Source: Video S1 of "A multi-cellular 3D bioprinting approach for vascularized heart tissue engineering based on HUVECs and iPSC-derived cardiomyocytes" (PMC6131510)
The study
The authors reprogram neonatal mouse skin fibroblasts into induced pluripotent stem cells (iPSCs), differentiate them toward the cardiac fate, and print them in alginate/PEG-fibrinogen hydrogel fibres, alone or with human endothelial cells, to build heart-like tissue.

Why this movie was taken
It checks the differentiated cells in ordinary 2D culture, before any printing. Mouse iPSCs were treated with BMP2 for 12 h, grown as embryoid bodies in hanging drops (3 days) and in suspension (3 more days), then plated on gelatin-coated dishes in cardiomyocyte differentiation medium. The movie appears to be a single-panel transmitted-light view with a round illuminated field; no fluorescent marker is mentioned or apparent. The dense dark area is not labelled. It lies in different places in the first and last frames, so the view may have been moved or changed to another field. Culture day, time interval, playback speed and scale are not given.

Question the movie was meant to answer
Do the differentiated cells in 2D culture show any movement or activity, and if so, where in the field and with what timing?

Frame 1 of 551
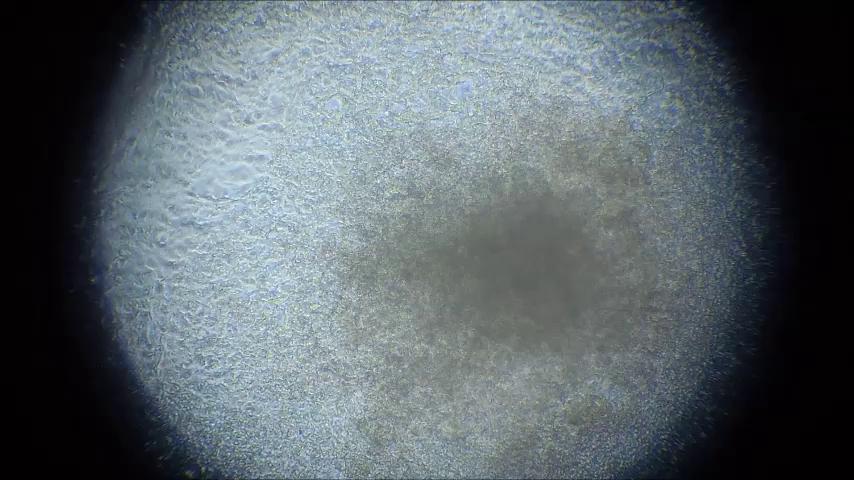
The culture is probably a plated embryoid body with its outgrowth: mouse iPSC derivatives that have attached to gelatin and spread from a thick core. The core is unlabelled, but a mass many cells deep would block transmitted light as this dense centre does, and it grades through a granular, crowded zone into a thinner sheet where separate flattened or elongated cells can be made out. Such outgrowths usually mix cardiomyocytes with fibroblast-like, endothelial and other cells, and shape alone cannot tell them apart here.

The early BMP2 pulse was meant to push cells toward mesoderm and the cardiac fate. In cardiomyocytes known from other work, pacemaker-like cells depolarize spontaneously, calcium enters through L-type channels and triggers further release from the sarcoplasmic reticulum, and calcium binding to troponin lets myosin pull on actin. Gap junctions pass the excitation between cells, so a connected patch shortens together and drags passive neighbours with it.

The movie tests whether any of these cells have built that machinery: beating should appear as repeated, local displacement that returns to its starting position, unlike slow crawling or whole-field drift. At this moment the tissue is dense and continuous enough to transmit force, but one still frame cannot show whether it contracts.

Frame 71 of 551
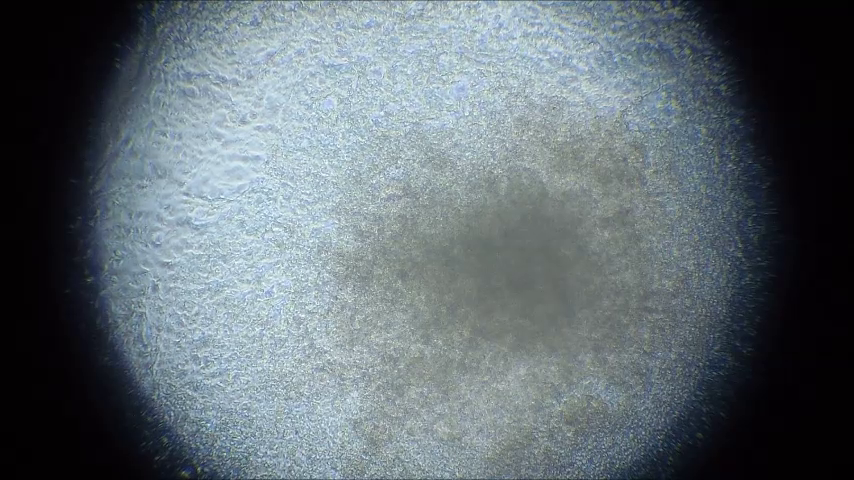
The outgrowth beats. Three times in this interval, peaking near frames 20, 42 and 65, cells in the sheet on the thin side of the core are pulled together and then released to where they were. Each pull lasts about 5 frames at half height, and the beats come about 22 frames apart. If playback is near real time at 30 frames per second, that is roughly 80 beats a minute, within the range reported for mouse iPSC cardiomyocytes (78 ± 34 a minute, PMC7169008).

Spontaneous, regular, fast twitches of this kind are strong evidence for cardiomyocytes whose calcium entry, calcium release and sarcomeres already work together, although no marker names the cells. The movement is small, roughly 1% of the core's width. It starts at one end of the thin side and reaches the far end, past the clear patch, about 5 frames later, so excitation is probably spreading from cell to cell. The far side of the core does not take part.

In the first dozen frames the whole tissue and the edge of the lit field also slide together by a few cell widths or less. That is a shift of the view, not a contraction.

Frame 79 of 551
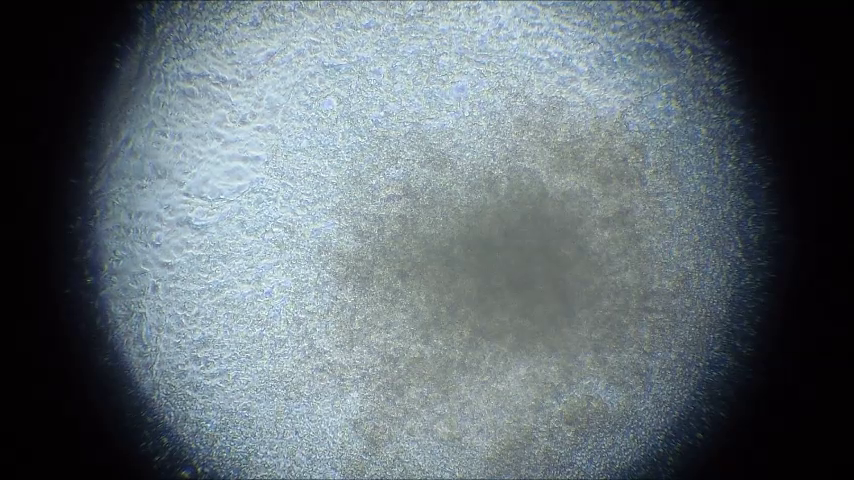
The outgrowth is relaxed between beats. The third contraction has just ended, and the flanking sheet now stays where it was, with its cells keeping their spacing around the clear patch and along the granular zone bordering the core. The small differences between neighbouring moments are no larger than image flicker.

This is what diastole should look like. In known cardiomyocytes, the sarcoplasmic reticulum takes calcium back up, actin and myosin disengage, and pacemaker currents slowly bring the membrane toward the next threshold. Eight frames are only about a third of the 22-frame cycle seen so far, so the missing beat is expected and is no sign that the rhythm has stopped. The return to the same resting position after each beat also argues that the sheet stays attached to the gelatin and springs back elastically, with no crawling.

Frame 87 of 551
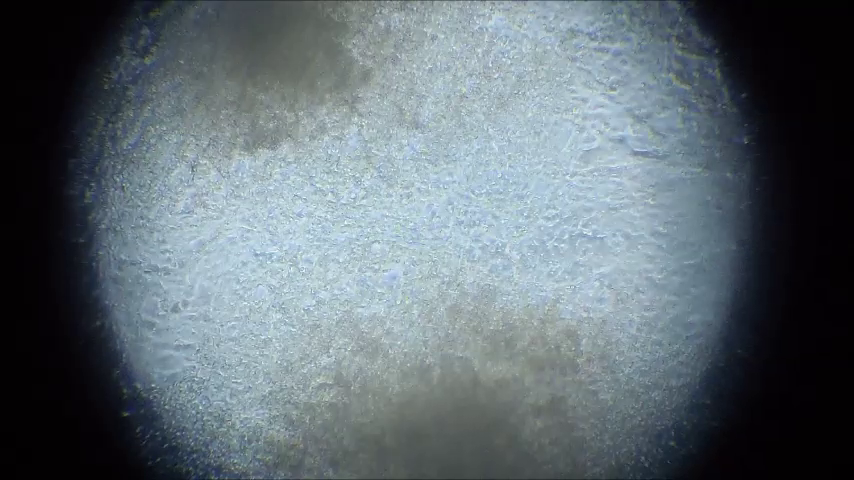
The culture holds at least two thick cell masses joined by a continuous outgrowth, revealed as the dish is moved under the lens. The first core, the second core and the sheet between them travel together and keep their arrangement, with motion streaks across the field, so this large displacement is not contraction. By the rhythm seen so far the next beat is due during this move, but it would be masked.

The second mass is probably another embryoid body that attached nearby, though it could be a lobe of the same one. Crowded, granular tissue fills the gap between the cores, thinning to flattened, elongated cells at the sides, as if two outgrowths had spread and merged. If cardiomyocytes connected by gap junctions span that bridge, the beat already seen beside the first core could pass across it and the masses would beat in step. If non-muscle cells interrupt it, each could keep its own rhythm. Neither is shown yet.

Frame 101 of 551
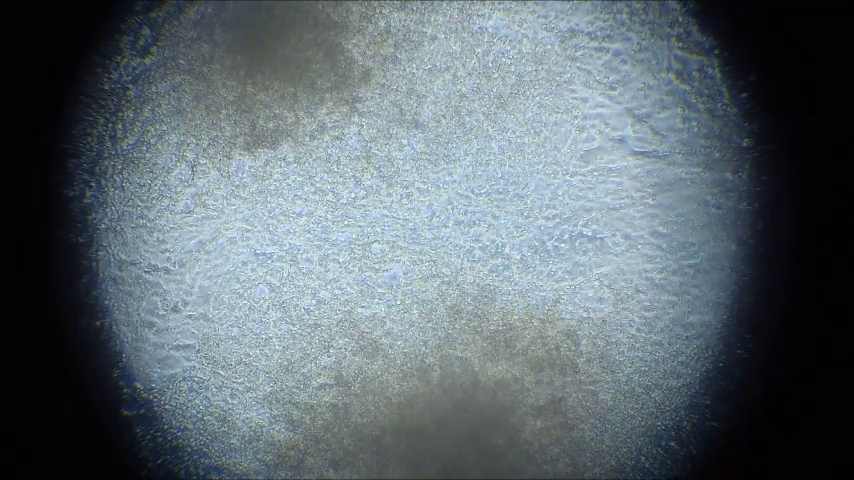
A beat travels across the tissue bridge from the first outgrowth toward the second. As the dish comes to rest, cells on the first core's thin side are still drawn in. A couple of frames later the middle of the bridge is pulled, and by about frames 92–94 the sheet around the rim of the second core is moving. Everything is back in its resting place by about frame 98, and the culture then stays still.

The order matters. If one shortening patch were simply dragging the whole sheet, all of it would move at once, with the pull fading with distance. Instead each region takes its turn over some 6 frames (about 0.2 s at 30 frames per second), as expected when an action potential passes through coupled cardiomyocytes. Gap junctions are the usual route. In cultures on elastic substrates, cardiomyocytes have also synchronized by pulling on each other without direct contact (PMC9541716), so mechanical triggering cannot be excluded.

The sharper view supports a continuous sheet of packed granular cells grading into flatter, elongated ones, with no obvious gap to stop the wave.

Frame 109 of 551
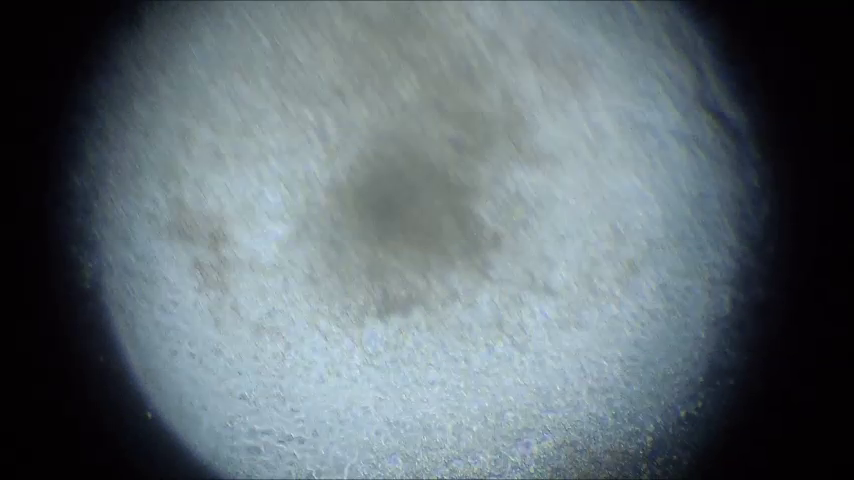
The culture is being moved under the lens again, so this interval reveals more of its layout but no contraction. Both cores and the sheet between them travel together, streaked by motion, until one core is almost out of view and the other is near the centre. The last beat has ended and, by the 22-frame rhythm, the next is not quite due.

The centred core now appears as a compact mass with a ragged margin. Less opaque tissue extends from its far side, and a small separate dense patch lies beside it. These differences probably reflect how many cells are stacked: the embryoid body has flattened unevenly, with cells spreading from its rim into the crowded sheet. The small patch could be a local cell pile, a fragment of the body or dead material.

The wave that crossed the bridge was heading for this core's rim, so this margin is a sensible place to look for the next beat. Any twitch here would be hidden until the dish stops.

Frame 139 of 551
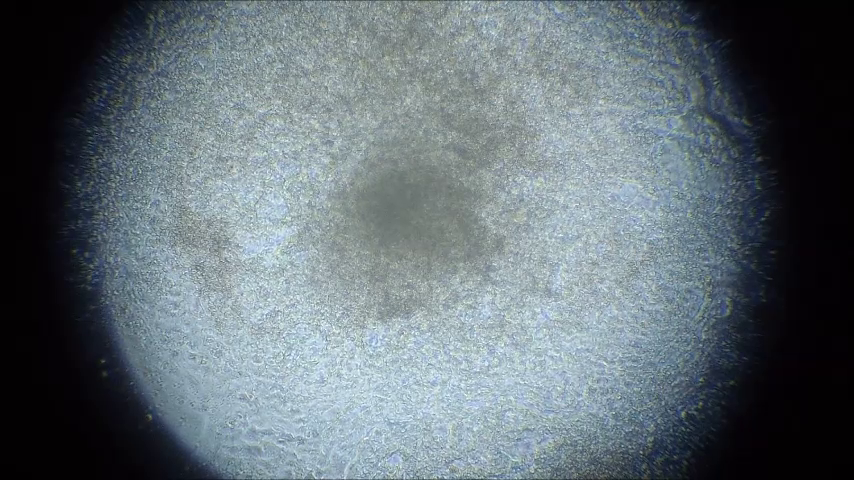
The second core's outgrowth beats twice while the dish is at rest, first around frames 112–118 and again from about frame 131. Cells in the paler area between the core and the separate patch are pulled together first. The sheet on the flank side of the core follows, and the core's margin on its far side moves last, a few frames later. Up to about a third of the visible tissue is displaced, mostly by about 1% of the core's width, and between the beats it returns to rest and lies still.

At the start of the second beat, the sheet on the near side is first tugged toward the first core and then, 3–4 frames later, swings back as the tissue beside the second core shortens. This fits a wave arriving from the bridge: upstream cells contract and stretch their still relaxed neighbours, which then shorten in turn.

The core itself is too opaque and featureless to show whether its interior contracts. The beat seen here involves the thinner, granular tissue around it, so working cardiomyocytes have probably spread out of the embryoid body or differentiated in its outgrowth.

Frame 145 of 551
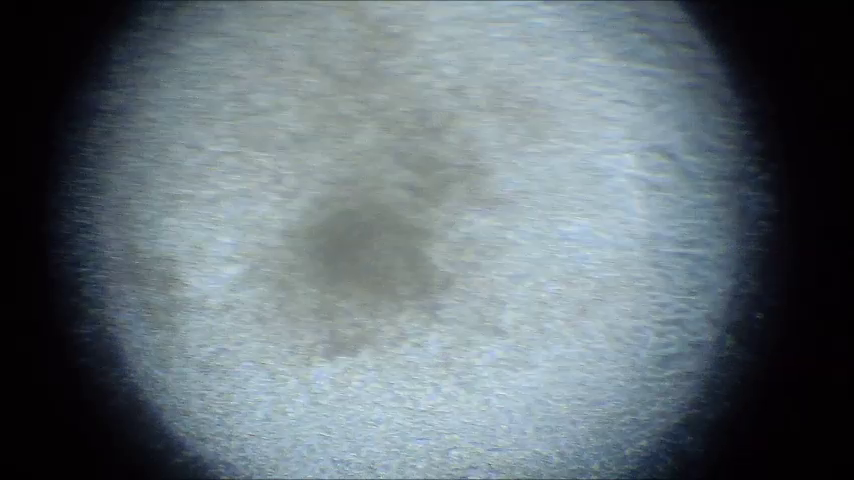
The culture is shifted under the lens once more, in two steps, just as its last beat dies away. The core, the thinner tissue on its far side and the small separate patch first move obliquely together, pause, then begin to slide sideways, all keeping their spacing. A contracting cluster would instead draw its neighbours inward and let them return. At the start, only the near part of the sheet is streaked while the core is still sharp. This probably comes from how the camera captures or encodes motion, not from a wave of shortening crossing the tissue: the true beat spreads from the near side more slowly and moves cells by far less.

During the pause the core's margin and the granular cells around it stay still, as expected for the relaxed phase of the cycle. The patch keeps its place beside the core through the moves, so it is probably attached to the same sheet and not loose debris, although settled dead material could also stay put.

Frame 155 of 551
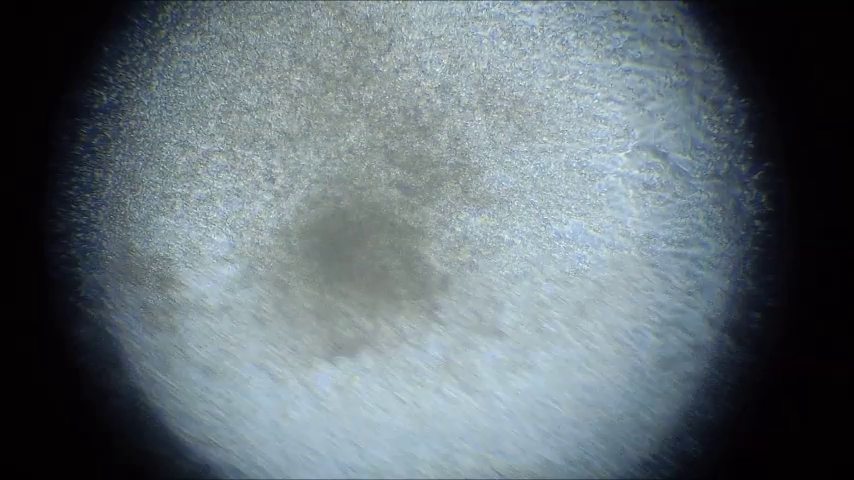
The core and its outgrowth stay mechanically quiet while the dish briefly rests, and then the dish starts to move again. During the pause, the core's ragged margin, the thinner tissue beyond it and the separate patch keep their spacing, and the granular cells between them are not pulled together and released. This rest falls wholly inside the gap after the beat that began near frame 131, so the cardiomyocytes are in diastole, probably with calcium pumped back into the sarcoplasmic reticulum. The stillness supports the regularity of the rhythm: no extra beat breaks into the pause.

At the end, the sheet on the near side of the core streaks obliquely while the core and far tissue stay sharp. A travelling contraction would draw cells toward a focus and tug on the core's margin. Instead, the streaks run parallel across the whole near sheet, including its flattened cells, and the same pattern accompanied the previous move. This strengthens the case that the camera is recording dish motion unevenly.

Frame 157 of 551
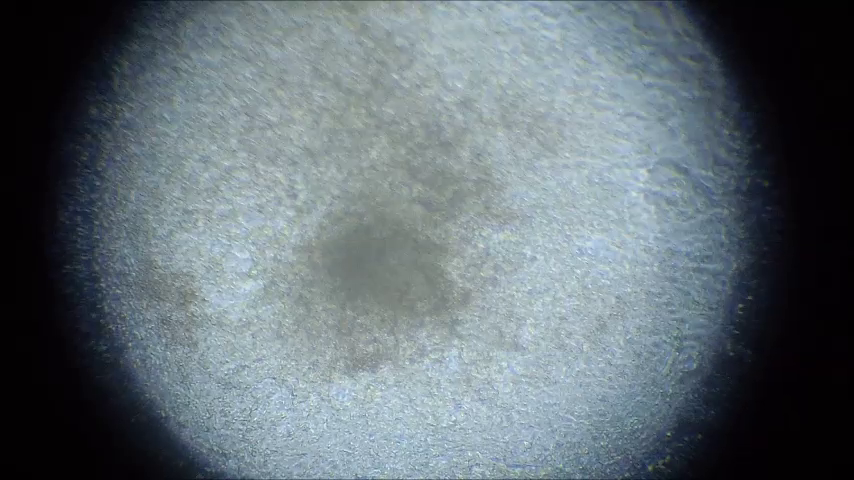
The core and its outgrowth are carried together by one short dish movement. The core, the small separate patch and the elongated cells on the far flank all shift the same way by about the same amount, then nearly stop. By the rhythm so far another beat is just due, but movements of about 1% of the core's width cannot be separated from this blur.

The streaking leaves the near sheet and appears in the tissue beyond the core. This looks like a travelling wave, but the cells keep their spacing as it passes and it crosses the field within about a frame, much faster than the beat spreads. It therefore further supports uneven recording of dish motion over electrical or mechanical spread.

The near sheet, now sharp again, shows granular cells meeting a thinner, ragged fringe of the core, probably where stacked embryoid body cells grade into the outgrowth.

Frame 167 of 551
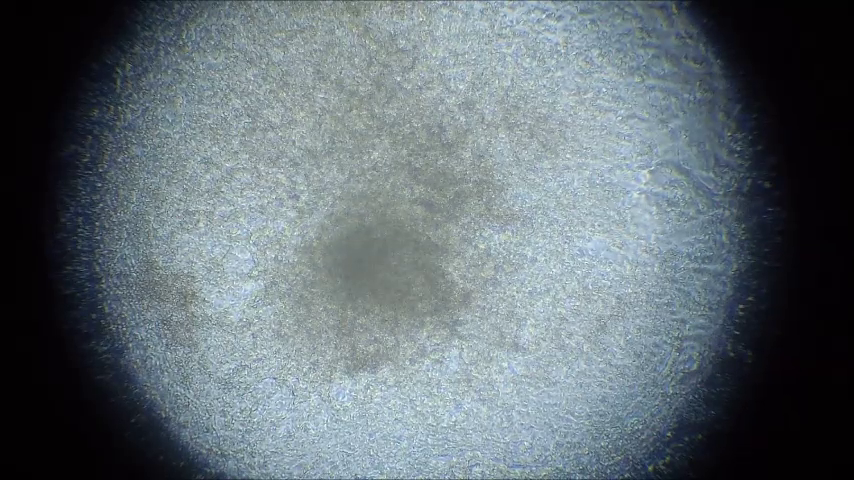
A beat is already under way as the dish comes to rest. In the first sharp moments the tissue between the core and the separate patch is drawn together. Two or three frames later the sheet on the flank side of the core is pulled in, and by about frame 163 the last movement is on the far flank. By about frame 165 all of it has relaxed, and the outgrowth lies still.

On that flank, the crowded granular sheet gives way to flatter, elongated cells, and fine curved ridges meet at a bright point. They are probably thickened cell borders or folds where the sheet is under tension. The ridges lie well away from the core, so if they are the contours noted earlier, cells wrapped around a domed embryoid body are a less likely explanation.

The tissue around these ridges gives a small tug near the end of the beat and springs back. The flank is therefore mechanically part of the beating sheet, either because it contains late-firing cardiomyocytes or because active neighbours pull on it.

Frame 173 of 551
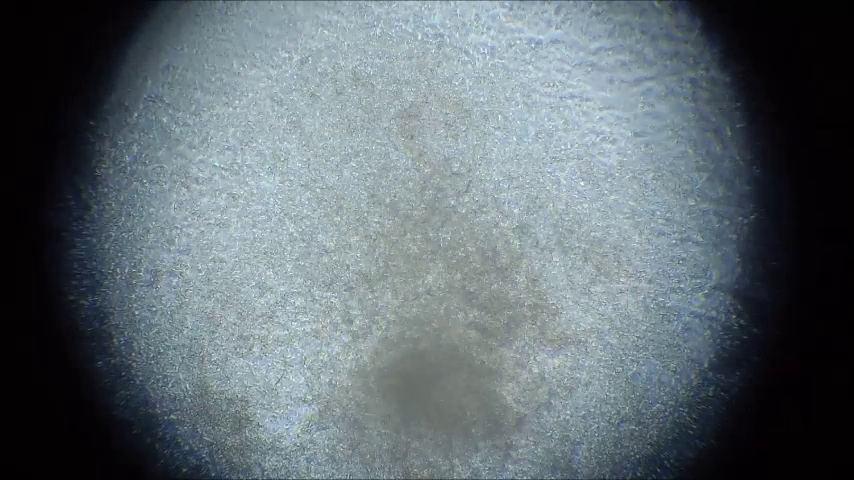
The culture is carried obliquely by another dish movement during the relaxed part of its cycle. The core, the separate patch and the lobe of less opaque tissue beyond the core all shift by about the same amount, then stop together. A beat would have changed the spacing between them and then restored it.

The move reveals more of the tissue beyond the core. The less opaque tissue narrows into a granular tail with a faint, slightly denser spot near its end, so multilayering probably declines gradually with distance from the embryoid body, with a few cells locally piled up. Alongside it, the crowded sheet gives way to a rippled region of flatter, elongated cells, which could be fibroblast-like or muscle cells.

This tail is thin enough for a twitch to show better than in the opaque core. It is still once the dish stops. The last beat ended only about 8 frames earlier, so that stillness is expected and does not yet show whether the tail contracts.

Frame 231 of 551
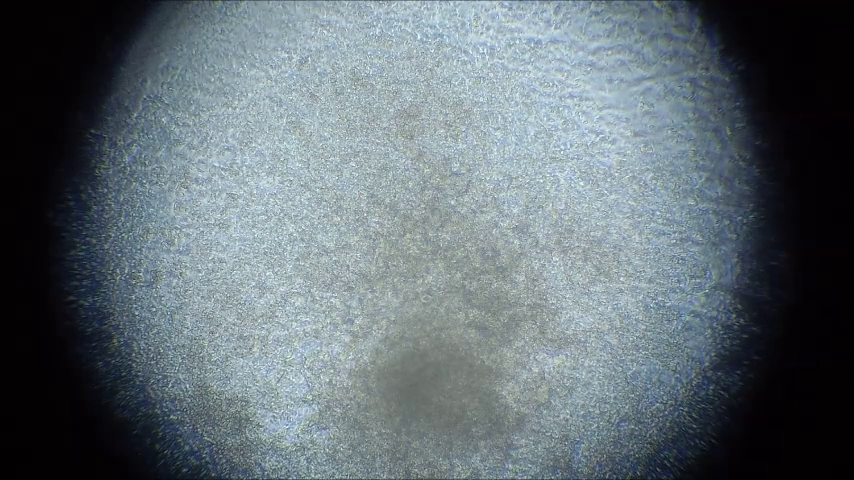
The outgrowth beats three times during its longest undisturbed rest so far, starting near frames 179, 201 and 223. Each beat follows the same route. Tissue between the core and the separate patch is drawn in first, the sheet on the flank side of the core follows a frame or two later, then the core's margin facing the tail. A small area beside the tail and the rippled flank move last, about 4–5 frames after the start. Roughly half a cycle of complete stillness separates the beats, and the third is still in progress at the end.

The repeated order shows a stable pattern of excitation, most simply a single pacemaking site upstream that triggers the rest. In coupled networks of pacemaking cells, the region with the highest intrinsic rate usually sets the rhythm for its neighbours (PMC9541716). The earliest visible movement lies on the side facing the bridge, consistent with the wave seen crossing from the first outgrowth, so the pacemaker is probably outside this field.

Most of the tail and the more distant sheet scarcely move. They may hold mainly non-muscle cells, or too few cardiomyocytes to displace a sheet that adheres to the gelatin.

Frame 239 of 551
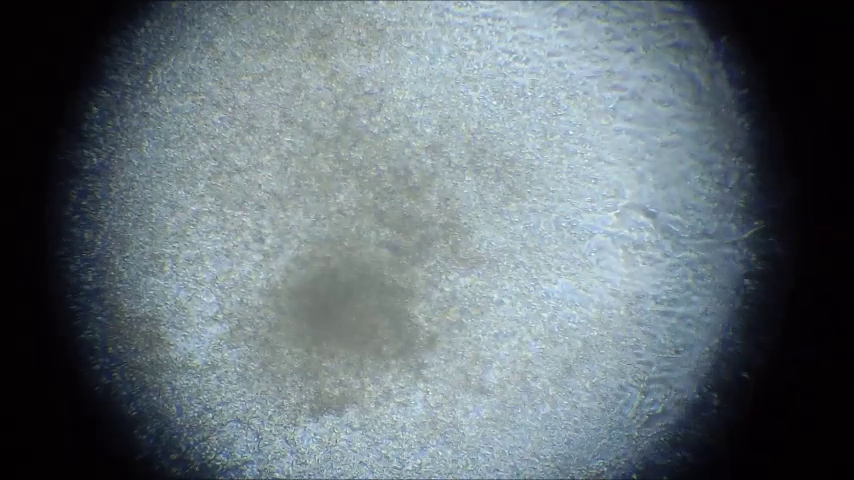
The core and its outgrowth are carried obliquely by another quick dish movement, which starts before the latest beat has fully relaxed. The core, its granular tail and the small separate patch travel together and keep their spacing, then are nearly still in the last moments. The tissue stays where it was carried, whereas a beat draws cells toward a focus and then lets them return.

The move brings the flank's curved ridges and bright junction back into clear view, probably the same ones seen earlier. Their persistence through several moves and beats favours stable folds or thickened cell borders over a passing contraction wave. It also exposes a ragged skirt of partly opaque tissue on the near side of the core, ending in a small denser clump before the granular sheet. Cells there are probably stacked unevenly where the embryoid body has spread. The tissue has only just come to rest and is between beats.

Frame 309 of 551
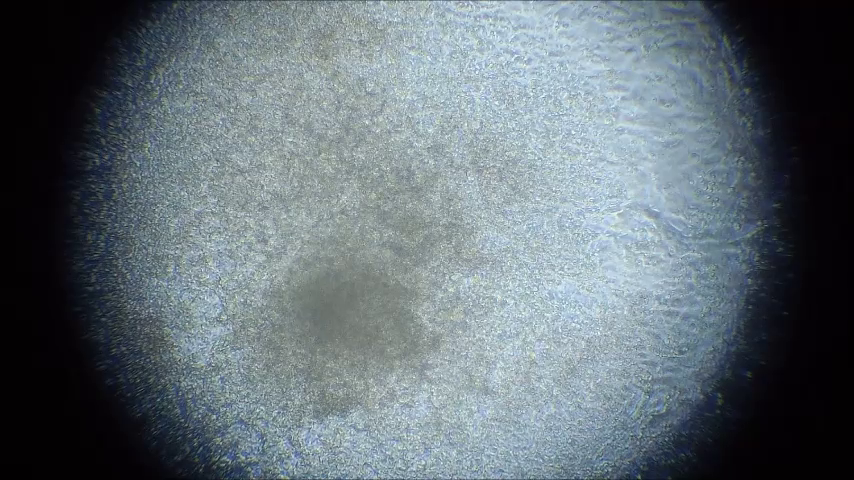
The outgrowth keeps beating through this long rest, with contractions starting near frames 246, 268 and 291. The first is partly overlaid by a small shift of the view. In the clearer beats, the near side of the core and the paler tissue by the separate patch are drawn in first. The flank-side sheet is pulled about 2 frames later and the core's margin facing the tail at about 3–4. The end of the tail and the ridged flank follow last, after 5–6 frames.

The movements do not all point to one spot. Cells converge on several separate foci around the core, on the ridged flank and beside the tail, and the tissue between them is stretched. Several clusters of cardiomyocytes probably share one excitation, each shortening when the wave arrives, with less contractile tissue between them. One strong central mass pulling on a passive sheet would have moved everything toward itself at once.

The flank's junction gives a slight tug with each beat, which suggests that the ridges lie in or beside one of the late-firing clusters.

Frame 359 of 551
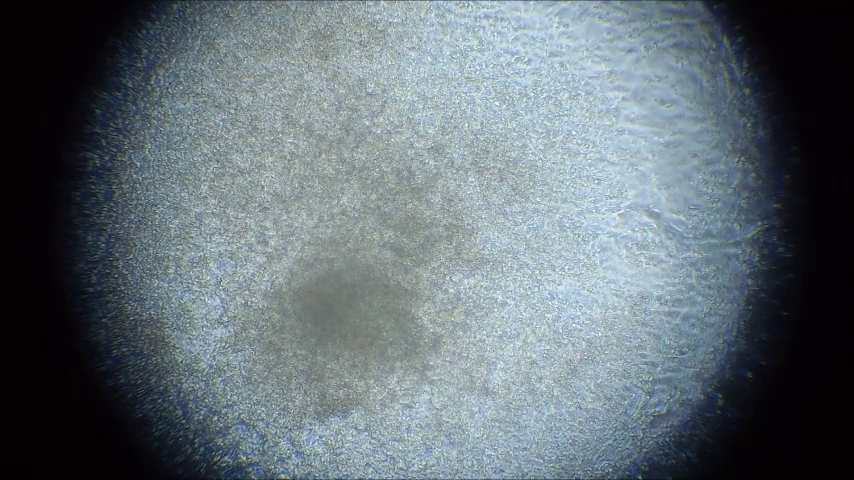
The same tissue beats twice more, from about frames 313 and 335, and a third contraction is beginning as the interval ends. The paler patch of granular cells near the core is among the first to move each time. The flank-side sheet, core margin, tail end and ridged flank then follow in the order seen before, and each returns to its resting place within about 10 frames of the start. Between beats the whole outgrowth lies still.

The spacing stays at 22–23 frames and the route does not change, so the pacemaker is steady and conduction through the sheet is reliable from beat to beat. Each local pull is brief, about 4–5 frames at half height, or some 0.15 s at 30 frames per second. That pace fits a cardiac twitch, and smooth muscle or crawling fibroblasts would be much slower.

The displacement is small and returns fully, as expected for clusters that shorten against neighbours still attached to the gelatin. Stillness of the more distant sheet marks where few working cardiomyocytes lie, or where they are too restrained to move it.

